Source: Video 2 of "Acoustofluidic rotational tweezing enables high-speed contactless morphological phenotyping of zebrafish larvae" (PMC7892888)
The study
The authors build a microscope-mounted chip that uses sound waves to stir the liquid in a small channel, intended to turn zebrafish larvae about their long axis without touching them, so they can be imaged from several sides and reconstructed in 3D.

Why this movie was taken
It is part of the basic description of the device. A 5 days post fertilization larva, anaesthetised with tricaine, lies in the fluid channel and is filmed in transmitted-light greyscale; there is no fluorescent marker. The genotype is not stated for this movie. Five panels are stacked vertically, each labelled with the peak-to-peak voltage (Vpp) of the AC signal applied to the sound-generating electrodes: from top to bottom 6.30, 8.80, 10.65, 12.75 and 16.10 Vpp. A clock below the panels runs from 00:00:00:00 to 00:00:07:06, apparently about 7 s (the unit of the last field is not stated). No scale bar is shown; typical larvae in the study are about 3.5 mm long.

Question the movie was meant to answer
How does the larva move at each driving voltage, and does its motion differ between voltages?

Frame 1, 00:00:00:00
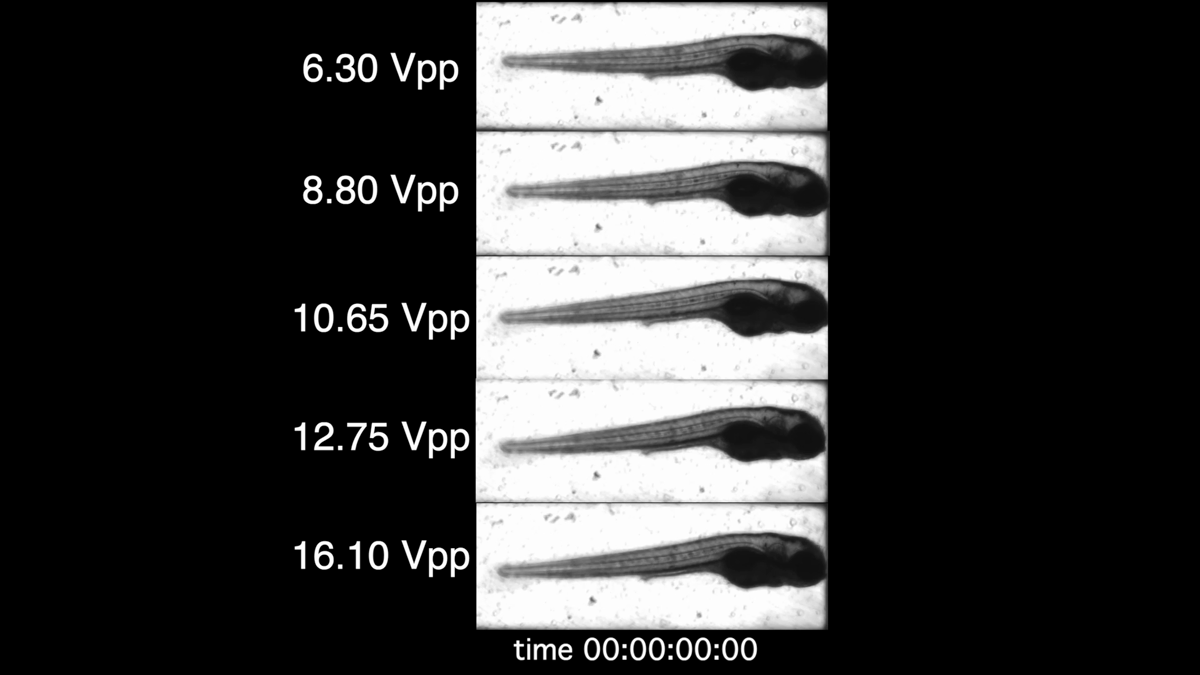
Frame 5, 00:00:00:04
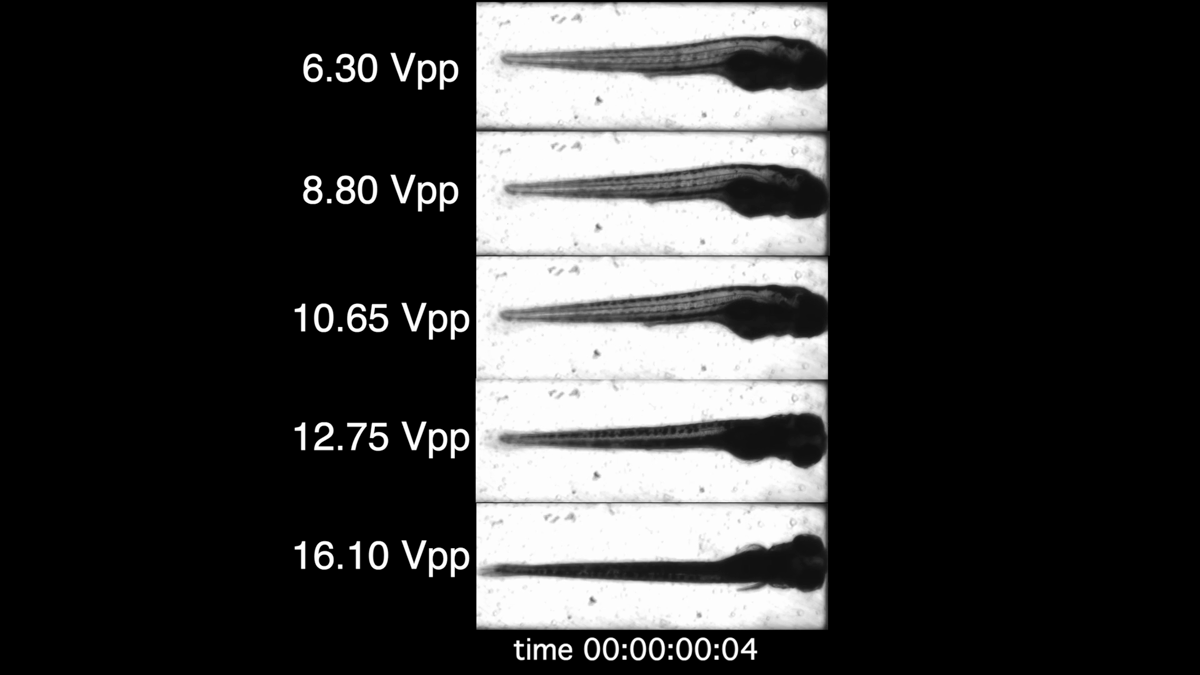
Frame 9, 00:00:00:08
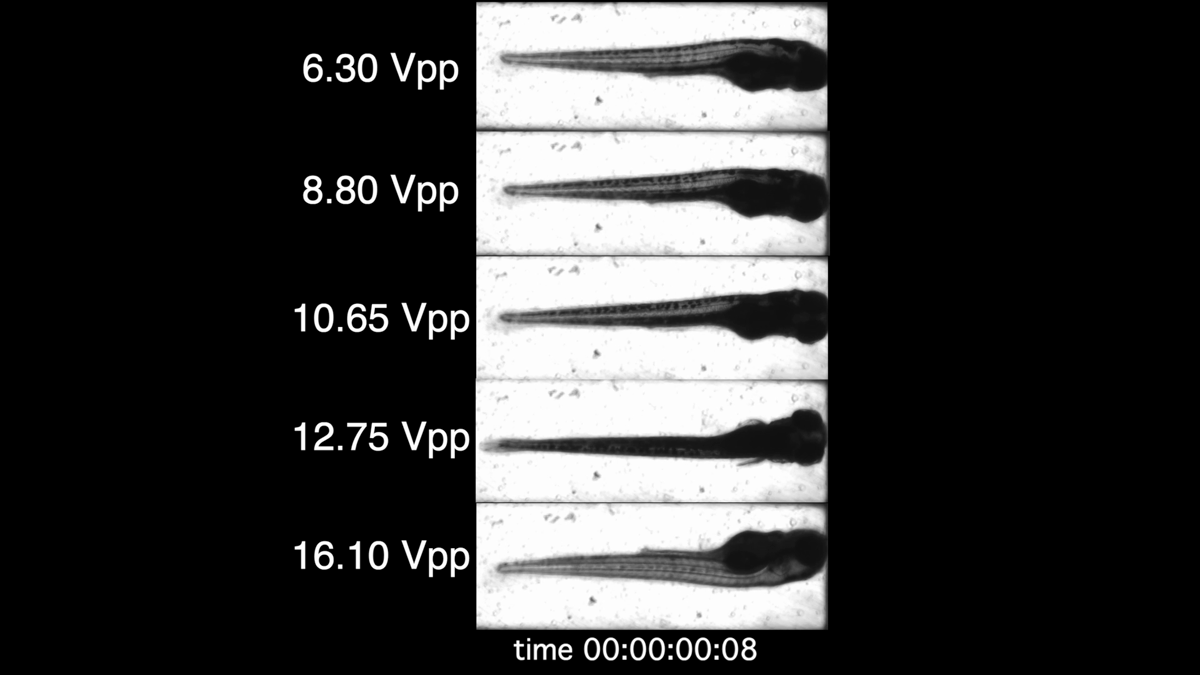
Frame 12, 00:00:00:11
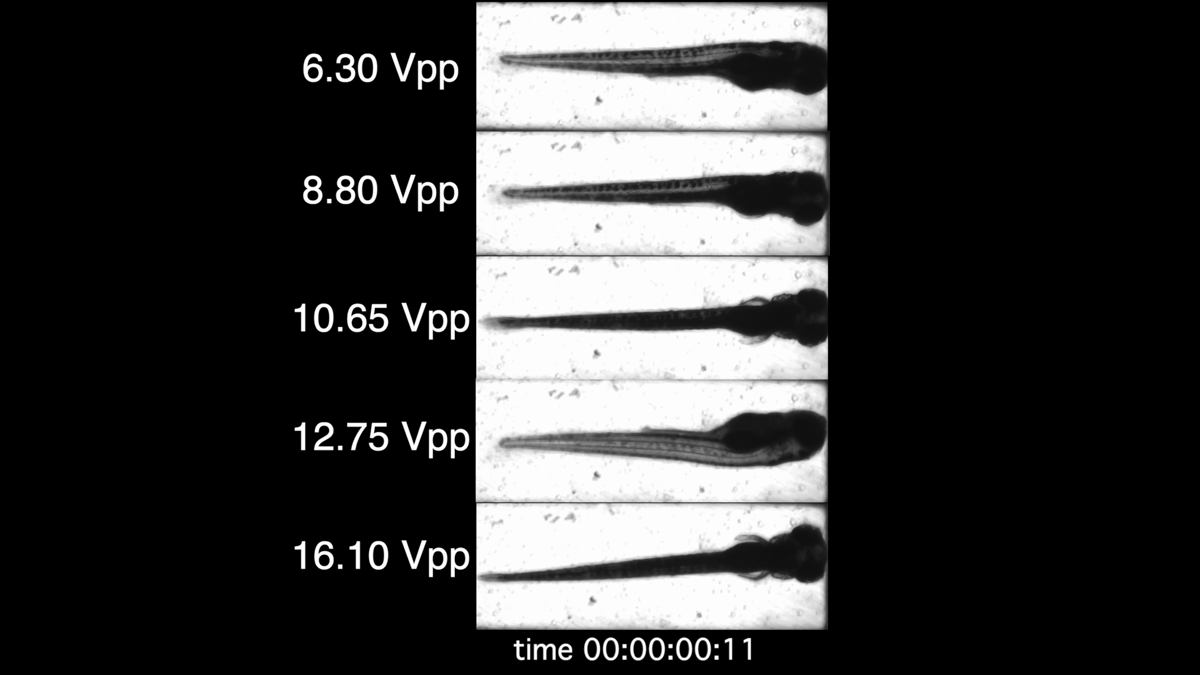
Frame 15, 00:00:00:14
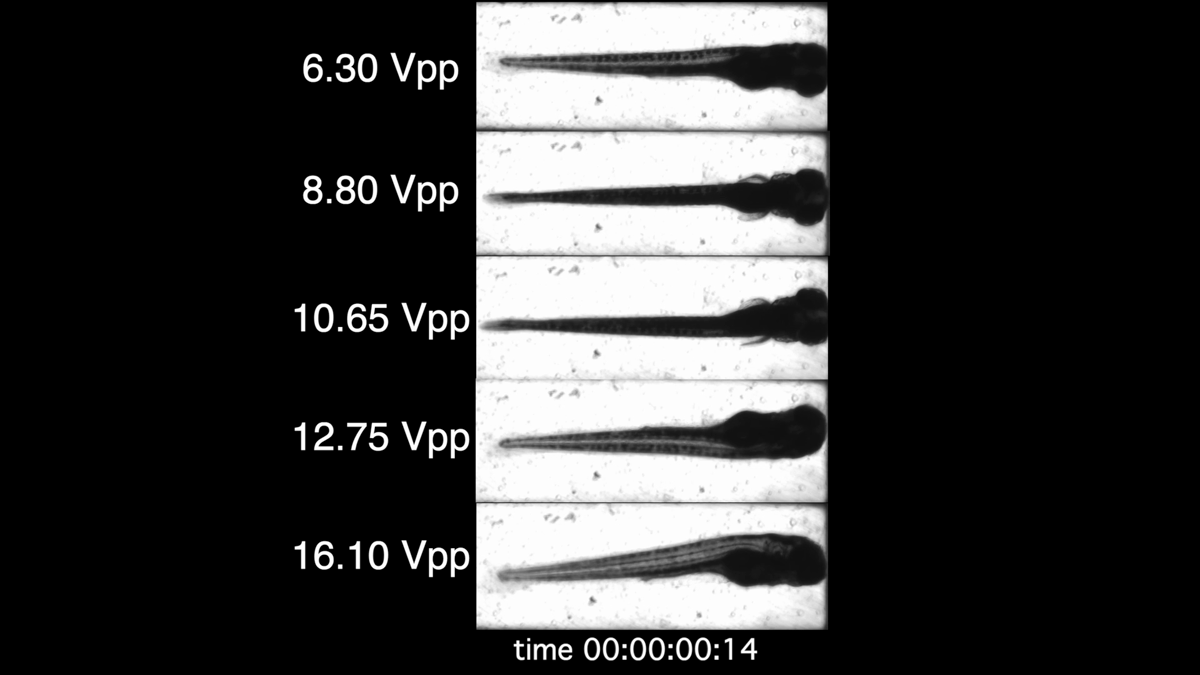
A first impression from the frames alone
Roll speed jumps between 10.65 and 12.75 Vpp, as if there were two branches and not one voltage-squared law. Seen: full turns last about 14-15, 23, 46-47, 62 and 90-100 clock ticks from 16.10 down to 6.30 Vpp. Between the two highest voltages the ratio (about 1.6) matches voltage squared. Among the three lowest, speed rises only about 2-fold where 2.9-fold is expected (apparent exponent near 1.4). Between 10.65 and 12.75 Vpp it doubles where 1.43-fold is expected. The endpoints still fit a square law, so the overall 6.3- to 7-fold range hides the break. A constant gravity torque should hurt the weakest drive most, yet 8.80 and 10.65 Vpp are the runs that look too slow against both extremes. Inference: at low drive the larva may roll close to or touching a channel wall, with extra drag, and be lifted or centred once streaming is strong enough. Alternatives are a change in transducer coupling, heating, run order, or clips retimed during editing.

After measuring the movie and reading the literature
Fish spin speed climbs steeply, without proven jump
The larva in this movie does spin twice as fast at 12.75 as at 10.65 volts, but this near-doubling appears in only one of the eight larvae whose speeds the paper plots, and that larva has an intermediate speed at an intermediate voltage, so two separate states of motion are not shown.

What cannot be tested comes first: there is no up-and-down sweep, no side view, no tracer speed against voltage and no run order. The cause of any break is therefore open. Only the shape of the curve can be judged.

An anaesthetised larva in a stirred channel should roll faster as the sound gets stronger, and streaming speed is usually expected to follow voltage squared (PMC4814581; PMC6189812). The first reader saw this larva double its speed between 10.65 and 12.75 Vpp and proposed two states of motion.

The numbers hold. Matching second turns to first, after removing repeated frames, gives 3.82, 2.51, 1.85, 0.906 and 0.582 s from lowest to highest voltage. The step is 2.04-fold against 1.43 expected; lower steps have exponents of 1.3-1.6. This is one larva with one two-turn run per voltage. All panels share one repeat pattern.

The two-state reading is not supported by Fig. 2e. Fish A matches the movie at all three shared voltages (1.82, 0.93, 0.61 s), so it is probably the same animal, which is inferred. At 11.4 Vpp, inside the supposed gap, its period is 1.36 s with a small error bar. The near-doubling occurs in 1 of 8 plotted larvae; the others show ratios of 1.2-1.6.

Some measurements speak against a purely individual, smooth curve. Fish B is steepest over the same 10.65-11.4 Vpp step as Fish A (2 of 4). In the 0.8 mm channel 4 of 4 larvae are steepest at 10.05-10.65 Vpp, so a shared device or low-drive effect is possible. No simple law fits the data within 15%, and one intermediate point cannot exclude a narrow jump above 11.4 Vpp.

Hints about cause are mixed. Sideways excursion of the head falls from 28 px at 6.30 to 12 px at 12.75 Vpp but returns to 17 px at 16.10, the same as at 10.65. Turning is uneven at 8.80 and 10.65 Vpp and nearly even at 16.10, but a torque giving that unevenness would cost only about 2% of mean speed by my calculation. The head does not reach the side edges of the strip; floor and roof are invisible. Speed drifts by 6-12% after onset in some runs, and modelled flow is fast enough for inertia to matter.

Neither other movie opened varies voltage.

Verdict: a correct measurement of a steep curve that the source paper already plots without comment on its slope. A jump or two branches is unproven and made less likely by the intermediate point. Low interest.

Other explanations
1. Two branches with wall contact at low drive (about 8%). For: head-top excursion falls from 28 px at 6.30 to 21, 17 and 12 px at 12.75 Vpp; 4 of 4 larvae in the narrow channel have a steep low-drive step. Against: intermediate 11.4 Vpp point; excursion rises again to 17 px at 16.10, equal to 10.65, so wobble does not track the break cleanly; the head outline stays about 15 px or more from the edges of the analysed strip. Floor or roof contact cannot be seen; hysteresis untested.
2. Constant gravity-like torque as main cause (about 5%). For: the half-turn through the yolk-at-bottom pose is longer at 8.80 and 10.65 Vpp (1.41 v about 1.1 s; 1.04 v about 0.8 s), less so at 12.75 (0.48 v 0.42), nearly even at 16.10 (0.30 v 0.28). Against: under a single-sine torque this asymmetry costs only about 2% of mean speed (my calculation), and 6.30 Vpp is not the slowest relative to V^2. The 6.30 run drifts, so its asymmetry is inconclusive.
3. Clips retimed in editing (about 5%). Against: same repeat pattern in all panels; periods agree with Fish A within about 2-6%. This depends on the inferred identity, and original frame rates are not available.
4. Amplifier/transducer response, heating or run order (about 30% as a contributor, overlapping the main claim). For: a power amplifier drives the device; speed drifts 6-12% with time; shared steep steps in 2 of 4 and 4 of 4 larvae. Against as sole cause: in the 1.34 mm channel C and D steepen at other voltages.

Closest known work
Nearest: PMC7892888 (source, opened): same device and same curve, with the intermediate point. What is left as new is only the slope analysis and the 6.30 and 8.80 Vpp periods, from one larva.
PMC4814581 (opened, passages): bubble streaming rotates HeLa cells, speed reasonably as V^2; microscopic cells, no steep region mentioned in the passages.
PMC6189812 (opened, passages): SAW streaming speed rises linearly with power; no rotating animal.
PMC6265899 (opened, passages): diatom rotation rises with voltage in 10 Vpp steps; no branches mentioned.
PMC12471655 (opened, passages): voltage varied in 10 Vpp steps for bead rotation; only partly read.
PMC8110787 (opened, passages): acoustic rotation of small organisms; no speed-voltage law in the passages.
A search for bistability or hysteresis in acoustic rotation found no match in titles or abstracts.

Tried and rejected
V^2, V^2 plus constant, power law and V^2+V^4 all leave 15-30% residuals for movie plus Fish A: the departure from a simple law is real in these data. Side-wall contact: not seen. Retiming: no sign. An earlier statement of mine that the other larvae all steepen elsewhere was wrong: Fish B shares Fish A's steepest step, and all four larvae in the narrow channel share one. Video 1 self-matching first gave mixed lags because alternate frames are kept; the lag curve settled it at 22.8 frames.

